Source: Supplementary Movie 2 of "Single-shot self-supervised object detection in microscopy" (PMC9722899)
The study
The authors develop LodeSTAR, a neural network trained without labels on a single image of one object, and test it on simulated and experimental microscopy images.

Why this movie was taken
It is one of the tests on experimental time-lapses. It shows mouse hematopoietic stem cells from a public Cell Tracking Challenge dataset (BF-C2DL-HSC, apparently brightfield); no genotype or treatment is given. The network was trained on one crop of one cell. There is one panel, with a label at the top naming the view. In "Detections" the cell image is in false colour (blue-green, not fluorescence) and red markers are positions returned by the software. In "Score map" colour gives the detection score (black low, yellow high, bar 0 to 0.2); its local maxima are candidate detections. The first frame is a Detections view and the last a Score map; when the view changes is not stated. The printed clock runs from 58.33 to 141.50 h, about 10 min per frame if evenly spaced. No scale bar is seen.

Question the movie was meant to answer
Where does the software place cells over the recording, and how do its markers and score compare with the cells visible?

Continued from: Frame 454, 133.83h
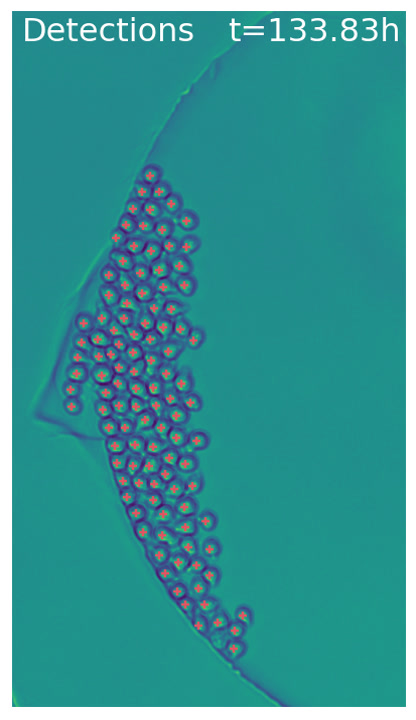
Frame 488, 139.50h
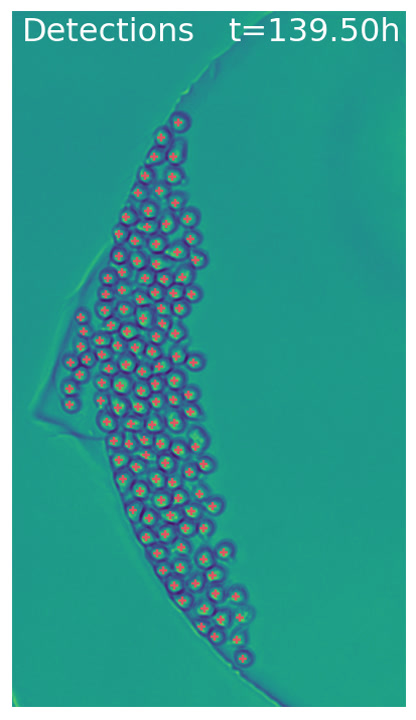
The stem-cell culture is nearing the end of its fourth division round: markers rise from about 111 to about 125, close to the 128 expected if all 64 third-round cells divided. Deaths or early fifth-round births could blur that match. The notch-wall group shows the process best. It grows from six cells to seven by 134.83 h and eight by 138.50 h, and each time a large round cell gives way to two smaller neighbours, as expected of mitosis.

The upper end climbs about two and a half cell diameters, mostly between 134.83 and 138.50 h, then slips back slightly. The lower end advances only in the last hour, so wall-guided crawling probably adds to crowding.

The granular body can be followed as neighbours pass it. It is displaced to the lower tip by 136.50 h and lies off the wall by 136.83 h, where advancing living cells overtake it after 138.83 h. It stays pale and granular and extends no tips, so the movement is probably passive and still fits death. It is marked in some frames, including 139.50 h, and unmarked in others. One swollen, irregular cell on the open edge has an off-centre marker; blebbing, division or overlap could explain it.

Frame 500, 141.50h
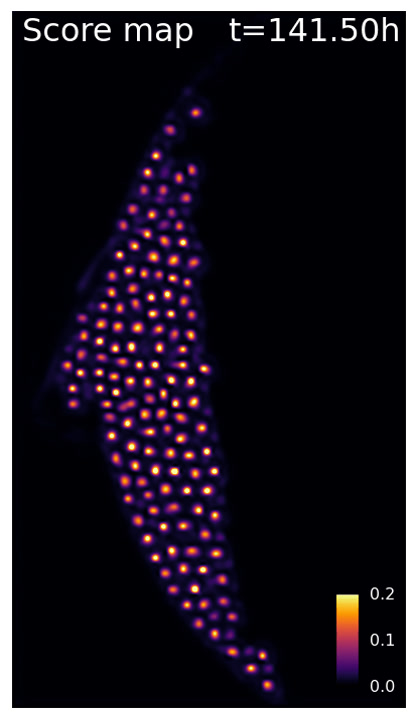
The stem-cell culture ends the recording packed into a dense band, completing its fourth division round and perhaps beginning a fifth. I count roughly 135 score-map peaks, against about 125 markers at 139.50 h. Passing 128 suggests that some cells are dividing early, as loosely aligned cycles allow, but weak spots between neighbours make the excess uncertain. Elongated peaks, including one beside the notch corner, could be newborn pairs or tightly pressed cells. From twelve cells to this takes about 83 h, an average doubling time near one day.

The notch-wall file falls from eight to about seven, so one cell probably joined the adjacent band. The lower tip advances about two diameters, mostly by 140.83 h, as a thin file along the wall, while the upper end climbs about half a diameter, then stalls as cells below it separate. The open edge smooths as protruding cells are absorbed.

The swollen edge cell is round with a centred marker by 139.83 h, favouring temporary blebbing or overlap over death.

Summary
Mouse hematopoietic stem cells divide repeatedly while crawling along a wall, probably that of the hydrogel microwell used for this dataset (PMC10333123). Twelve cells at 58.33 h become sixteen by 60.00 h, as large round cells give way to smaller pairs; one is caught with a narrow waist at 59.50 h. No net gain follows until after 72.33 h, as expected while cells grow and replicate DNA. The count then reaches about 32 by 90.83 h, 50 by 104.67 h, 62 by 116.00 h, 108 by 132.67 h and 135 by 141.50 h. Division explains this growth because no cells arrive across the open floor. Overall, the population doubles about once a day.

Between divisions, cells repeatedly taper, round up, extend short tips and exchange neighbours, probably through actomyosin contraction and weak adhesion. Daughters fill gaps, turning the loose string of 69.17 h into a dense band by 121.33 h. The band's ends advance and retreat, and upper cells leave it and return between about 95 and 99.67 h, so wall-guided crawling adds to crowding. At least one cell probably dies. These images cannot show whether the descendants remain stem cells; in other cultures HSC progeny switch toward multipotent progenitors as they divide (PMC5548907).

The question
The movie answers this partly. In the outline views, the software places almost every marker on a cell and follows births, shape changes and contacts. Markers match all cells at 58.33, 69.17 and 94.33 h, and none falls on the wall. Misses at 61.50, 62.50, 66.33 and 104.67 h affect squeezed or irregular cells and are mostly brief. The software also marks one probably dead cell on and off from 125.83 h, so its count is not strictly of living cells. Score peaks agree with cells across view changes: thirty at 86.50 h against thirty at 87.33 h, and about 73 at both 121.33 and 122.17 h. The wall scores faintly. At 141.50 h, weak peaks between neighbours cannot be checked against outlines. There is no ground truth, and apart from brief fades the two views do not show the same moment.

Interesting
1. Division rounds are long and come to overlap. Most second-round births fall within 74–82 h, but the last come near 90 h; the third round begins at about 93.5 h, and the count passes 64 only near 118 h, when the fourth is probably starting. The four early births may be only the tail of a wave, so they are no guide to its width. Cycle lengths may vary between relatives, or differentiation may alter them. I am fairly sure of the spread, not the cause. Lineage tracking with a FUCCI cycle reporter and stem-cell markers would test this.

2. The cells stay by the wall although open floor remains and single cells sometimes step out and return. Contact guidance, a sloping microwell floor, mutual attraction or a secreted signal could hold them there. The confinement is clear, but its cause is unknown. Single cells could be seeded in flat wells and in wells with different wall shapes, with and without flow.

3. Few cells appear to die, but a large round cell near the lower wall stays round for over three hours, fails to divide and becomes a granular body by 125.67 h. It can be followed to at least 139.50 h, pushed about by neighbours. My confidence in death is fairly high; that it followed a failed mitosis is a guess. Its on-off marker means that detection alone does not report viability. Annexin V with a membrane-impermeant dye and a chromatin label would test both points.

